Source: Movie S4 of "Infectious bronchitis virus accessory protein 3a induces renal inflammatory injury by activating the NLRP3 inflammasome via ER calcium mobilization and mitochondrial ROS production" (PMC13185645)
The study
The authors ask how the virus and its accessory protein 3a affect inflammasome signalling and calcium handling in host cells. For part of this they use G-CEPIA1er, a fluorescent calcium probe targeted to the endoplasmic reticulum (ER), expressed from a plasmid in BHK cells (a hamster kidney line).

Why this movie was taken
It belongs to a set of four made to test the probe: probe or plain EGFP, each with or without thapsigargin. Here BHK cells carry an EGFP control plasmid and receive 1 µM thapsigargin, which blocks SERCA, the pump that moves calcium into the ER. No viral protein is mentioned for this movie. Green is EGFP, which is not a calcium sensor. Single panel, live confocal imaging about 24 h after transfection, 100× oil objective, laser kept low to limit bleaching. The printed clock runs from 0 to about 17 min 9 s over 120 frames, about 8.6 s apart if evenly spaced. No scale bar is visible in the frames supplied.

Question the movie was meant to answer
What happens, if anything, to the green signal of EGFP-expressing cells over time under thapsigargin?

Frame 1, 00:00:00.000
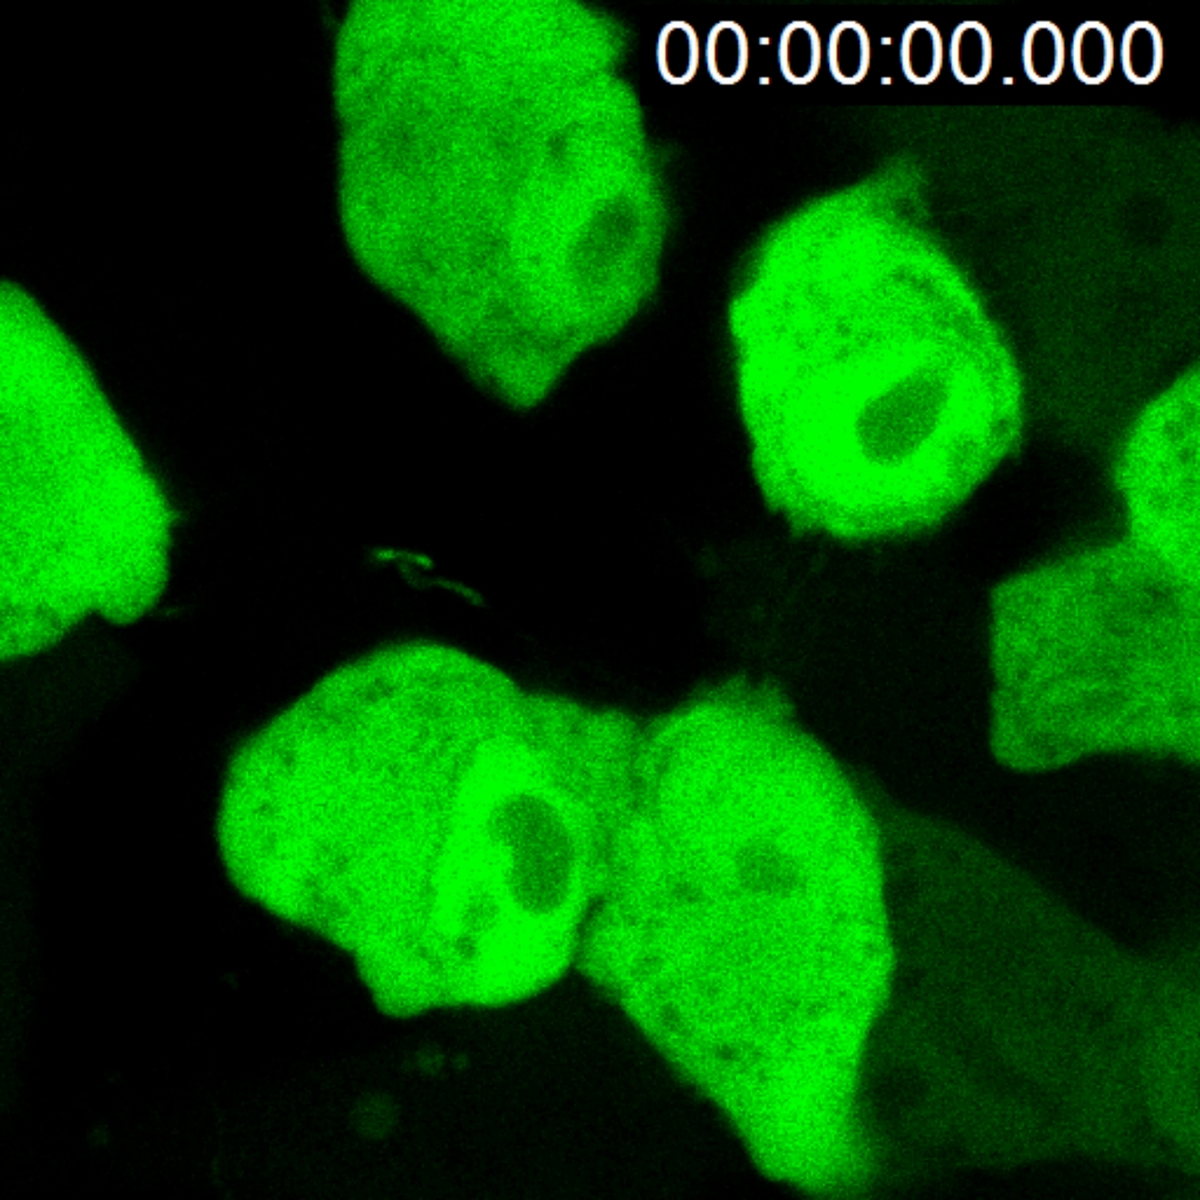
These BHK cells make EGFP from a transfected plasmid, and the protein, small and untargeted, diffuses freely through cytosol and nucleoplasm. The cells differ widely in brightness, from near saturation to barely visible, as expected when each takes up a different plasmid dose. In several, EGFP fills a bright rounded nucleus around a darker oval, probably a nucleolus too dense to admit much of it. Small dark spots in the cytoplasm are probably vesicles or mitochondria that exclude it.

In a resting cell, SERCA pumps calcium into the ER against a steady leak, keeping the lumen at hundreds of micromolar while the cytosol stays near 100 nM. Thapsigargin stops the pump, so the leak drains the store and cytosolic calcium rises, often opening store-operated channels in the plasma membrane. EGFP senses none of this and is not in the ER lumen, so this movie asks whether the drug, bleaching, focus drift or changes in cell shape alter fluorescence by themselves.

At clock zero the transfected cells look intact: EGFP is retained, edges are continuous with short fringes of protrusions, and neighbours touch. The frame cannot show whether thapsigargin has already acted, and the brightest cells, being near saturation, could hide small changes.

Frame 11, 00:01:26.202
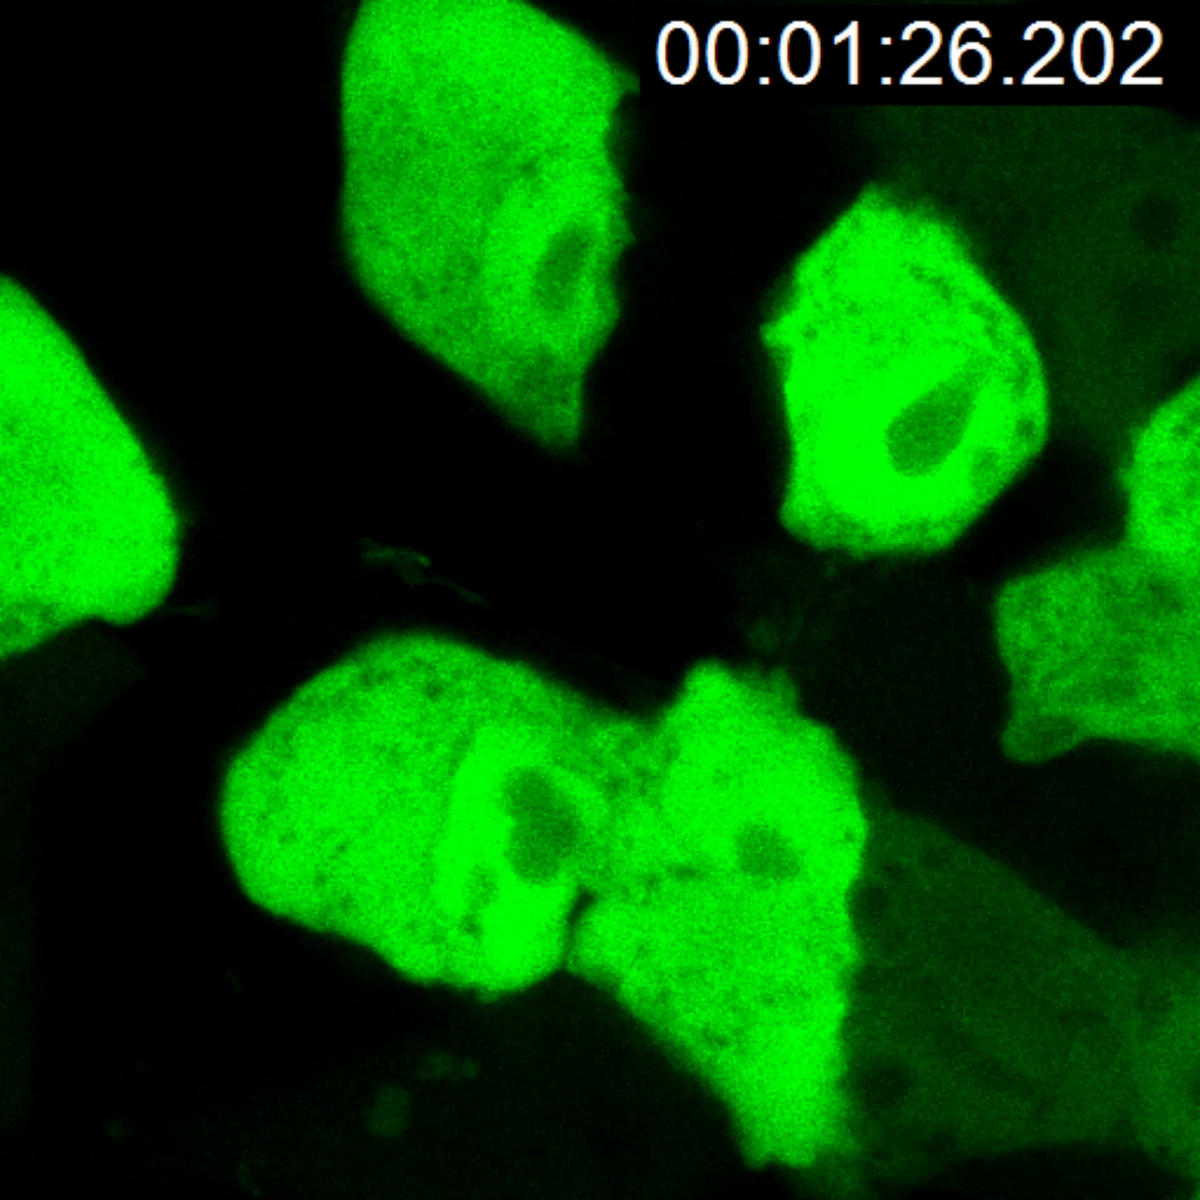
The cells are reshaping within the first minute and a half while holding on to their EGFP. The bright, rounded cell pulls its margin in on the side facing the open gap, becomes angular with pointed corners, and shifts the other way, carrying its nucleus along. The cell above narrows beside its nucleus as its lower tip extends, and the right-hand cell of the touching pair draws in its free side and tail. These changes build gradually and differ in direction, while the faint neighbours barely move, so stage drift cannot explain them.

Actomyosin contraction and edge remodelling probably drive this. Calcium leaking from the ER could promote it through calmodulin and myosin light-chain kinase, but ordinary motility would look similar, and this movie has no untreated comparison.

EGFP is not lost; it creeps up by a few to about twelve percent across the cells, including faint ones whose shape hardly changes. Thickening of contracting cells may contribute, but a rise this general probably also reflects the focus settling, since the companion recording of untreated EGFP cells starts with a similar small rise. Either way, EGFP is not reading calcium.

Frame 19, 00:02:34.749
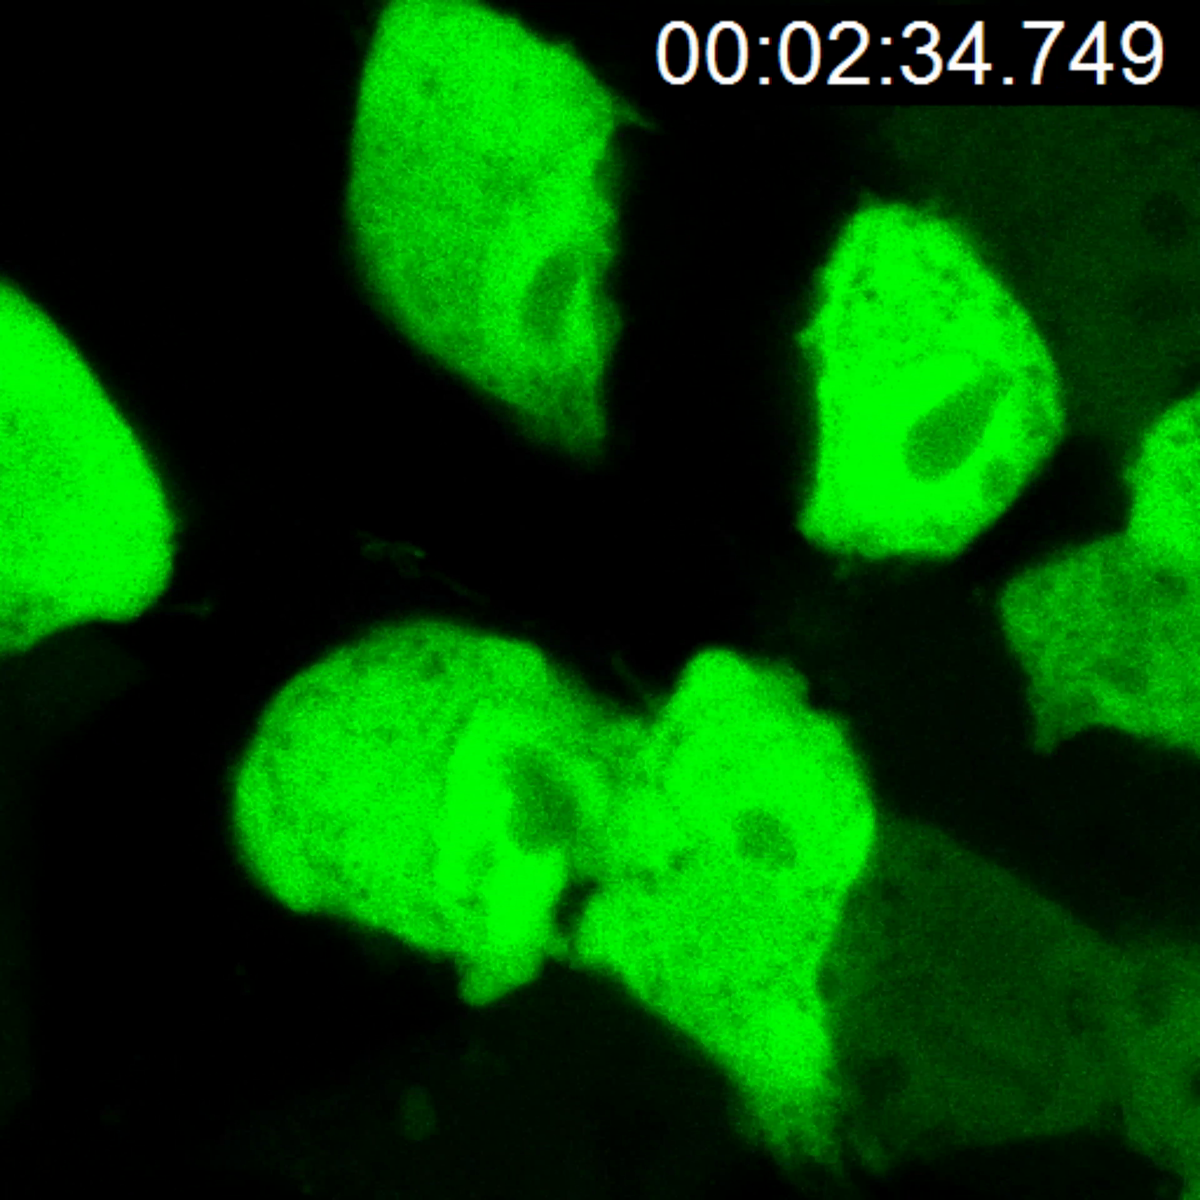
The cells keep contracting and crawling while their EGFP stays in place, and the shrinkage is shared: every bright cell, and the moderately expressing cell that draws in its foot beside the flank of the bright one, covers less area than at the start of the interval. The bright, rounded cell draws its gap-facing margin in further than its opposite side advances, so it narrows as it moves, and its nucleus travels with it. The cell above pulls in its outer flank and extends its lower tip. In the touching pair, the left cell's lower margin retracts around a lobe that now juts out, and the right cell's tail thins to a frayed end, as if adhesions hold those points while the cortex shortens.

The contraction is gradual, with no abrupt jump, but this does not argue against calcium: a store emptying through its leak would raise contractility over minutes. Actomyosin tension and adhesion turnover would also suffice without the drug.

EGFP shows no general decline, and the upper cell looks slightly brighter as it narrows, probably because it is thickening or shifting in the focal plane. Retained EGFP argues against membrane rupture, but says nothing about how full the ER store is.

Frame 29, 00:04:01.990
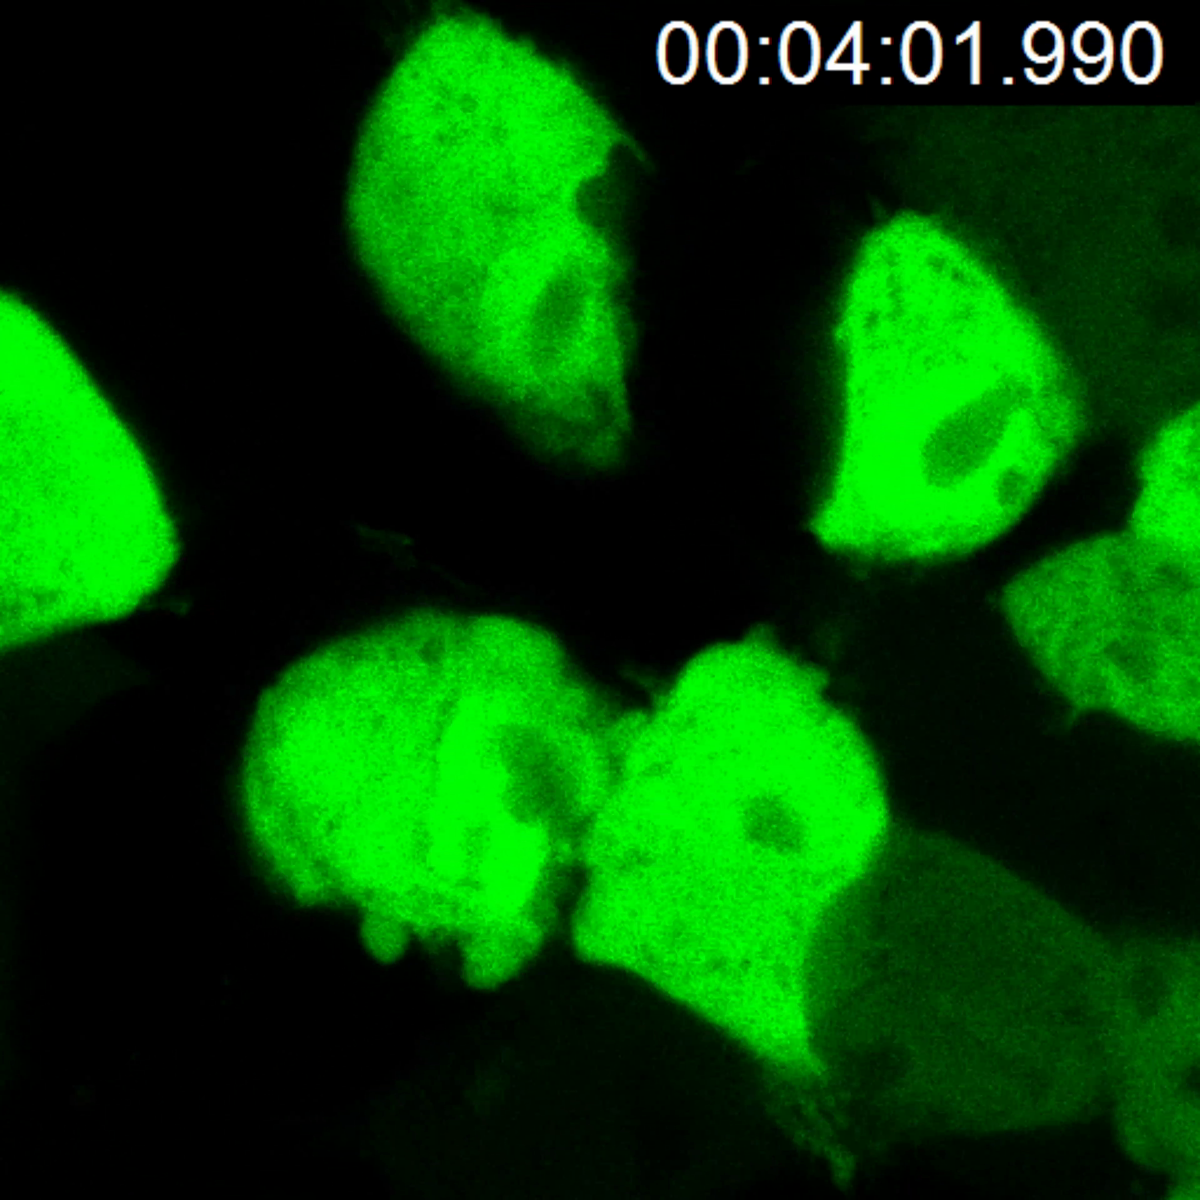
Contraction in these BHK cells has now begun to push cytosol out as blebs. The left cell of the touching pair grows a new round, EGFP-filled knob on its lower margin, first clear about a minute into this interval, beside the older lobe. That lobe has also rounded, so it is probably a bleb rather than the adhesion-held point I suggested. Actomyosin squeezing probably raises internal pressure until membrane lifts off the cortex and cytosol flows in. Blebbing alone does not mean cell death.

The right cell of the pair withdraws its tail body, leaving fine strands that are probably retraction fibres still anchored to the substrate. The bright, rounded cell's gap-facing side bows inward to a sharp corner. The upper cell gradually opens a round notch above its nucleus, either a bay in its margin or a vacuole excluding EGFP.

Contraction is not limited to the brightest cells. The very faint cell below the pair pulls its thin outer edge in by about a tenth of the field's width, so a high EGFP load is not needed. Calcium released by thapsigargin could be boosting contractility, but this remains untested here. EGFP shows no general loss.

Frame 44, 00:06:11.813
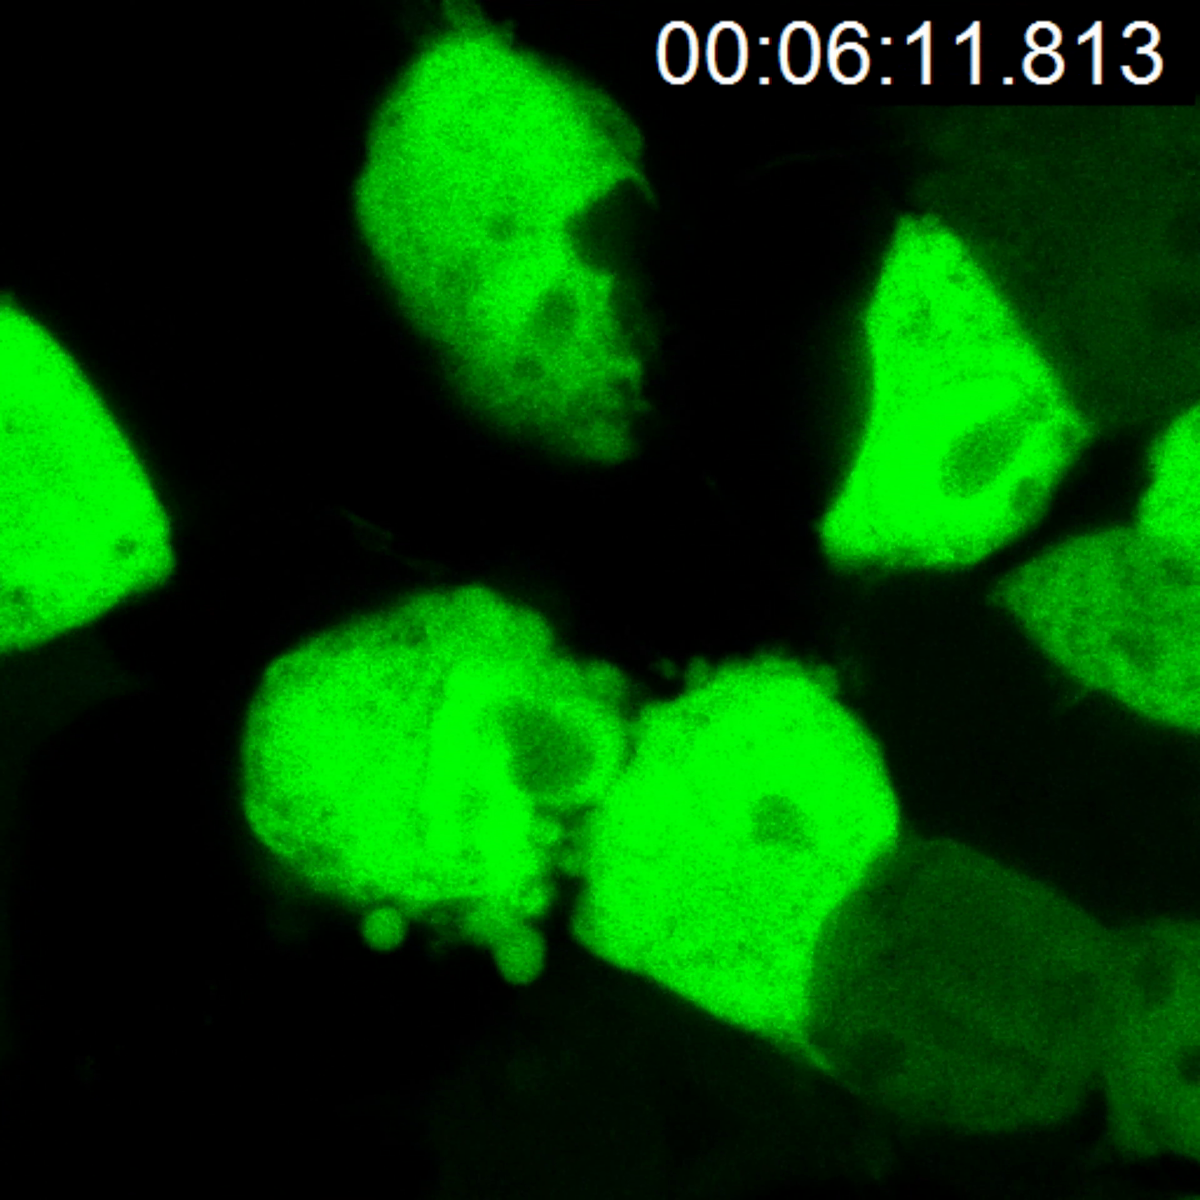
Blebbing has spread within the touching pair and its blebs turn over, so membrane is being both released and reclaimed. The left cell first draws its older lower lobe nearly flat, by about 5 min 3 s. A new bud appears at its edge about 9 seconds later and is a full round bleb by 5 min 20 s. Such fast inflation fits cytosol driven under pressure through a break in the cortex. The neighbouring knob tapers, then rounds up until it looks separate in this optical plane, although a neck may lie outside it. From about a minute into the interval, both cells also bud small blebs along their upper margins beside the contact. All of them keep EGFP, so their membranes are holding.

The right cell's tail strands fade from view by about 5 min 10 s and its outline rounds, leaving one thin process along the dim neighbour; the retraction fibres probably let go. The bright cell tapers into a triangle, stretched between corners that are probably still anchored. The upper cell's notch widens beneath a thin strand, which favours a bay in the margin over a vacuole.

The faint cell below the pair keeps drawing in its edge, so contraction is widespread although blebs are seen mainly in the pair. Calcium stress, light damage or transfection stress could each contribute. EGFP still shows no general loss.

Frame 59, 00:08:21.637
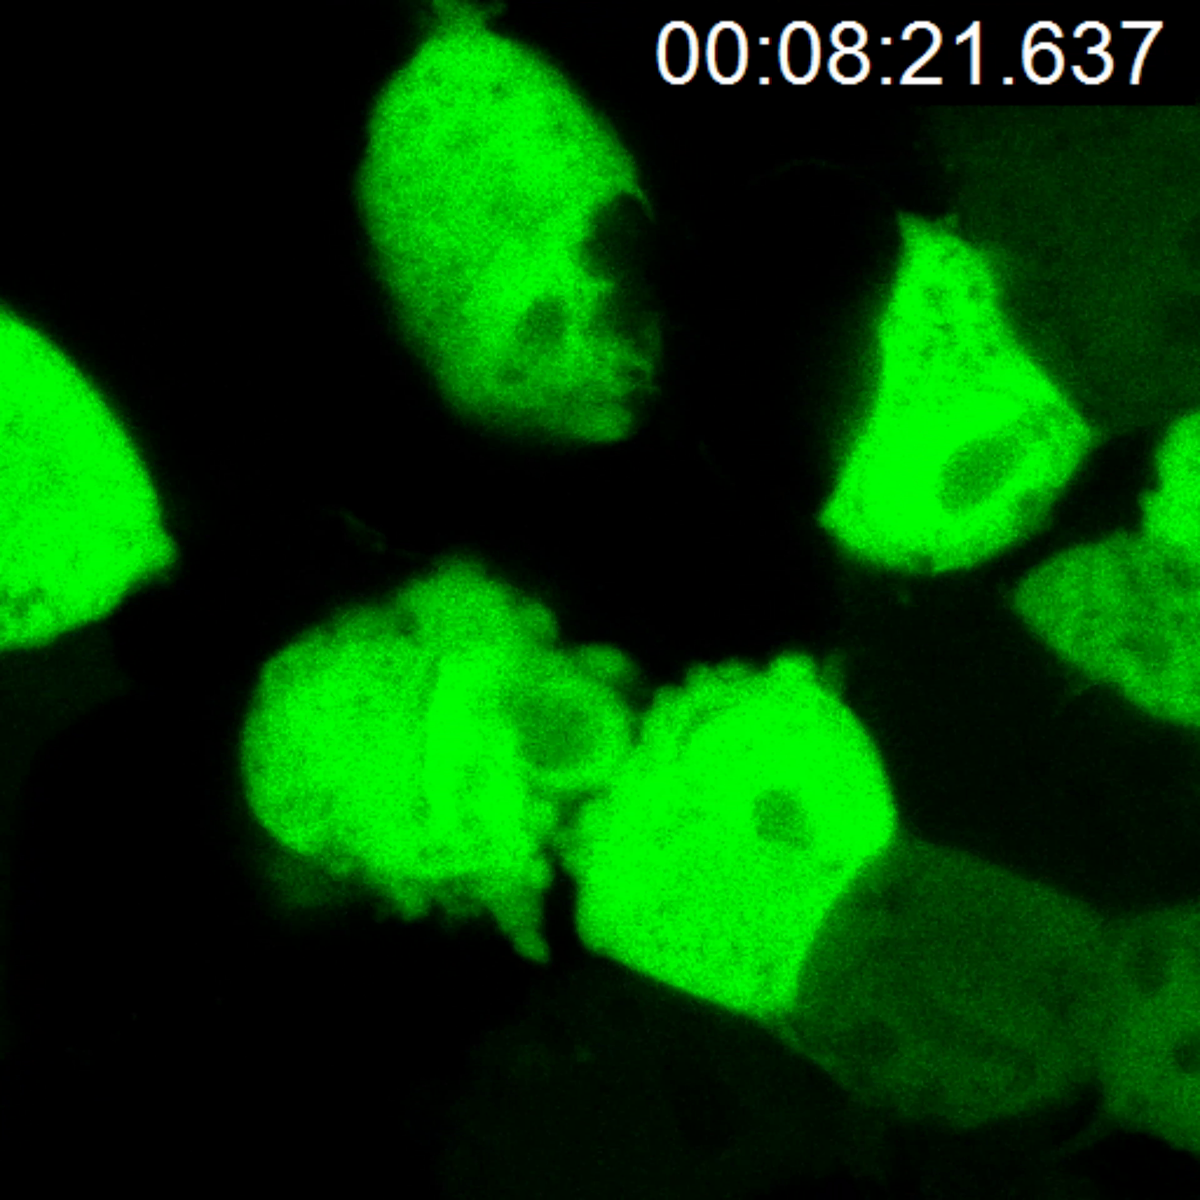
The left cell of the touching pair is now taking blebs back in, so its cortex is still active and this is not simple swelling towards rupture. Its nearly detached knob is drawn against the body and flattens into the margin by about 7 min 40 s, so it was almost certainly still joined by a neck outside the plane. The other knob loses its roundness within the first minute and becomes a tapered finger. In other cells, actin reassembles under bleb membrane and myosin pulls it back, which probably happens here too.

Elsewhere pressure still pushes outward. The left cell's upper lobe bulges further, and the right cell's upper edge becomes scalloped above a dim arc, perhaps its old cortex or the nuclear boundary. The right cell's trailing process shrinks away.

The bright cell's far end narrows to a neck as its flank bows inward, and the upper cell's lower tip retracts. EGFP is retained without clear general dimming; thapsigargin's part in the contractility remains unresolved.

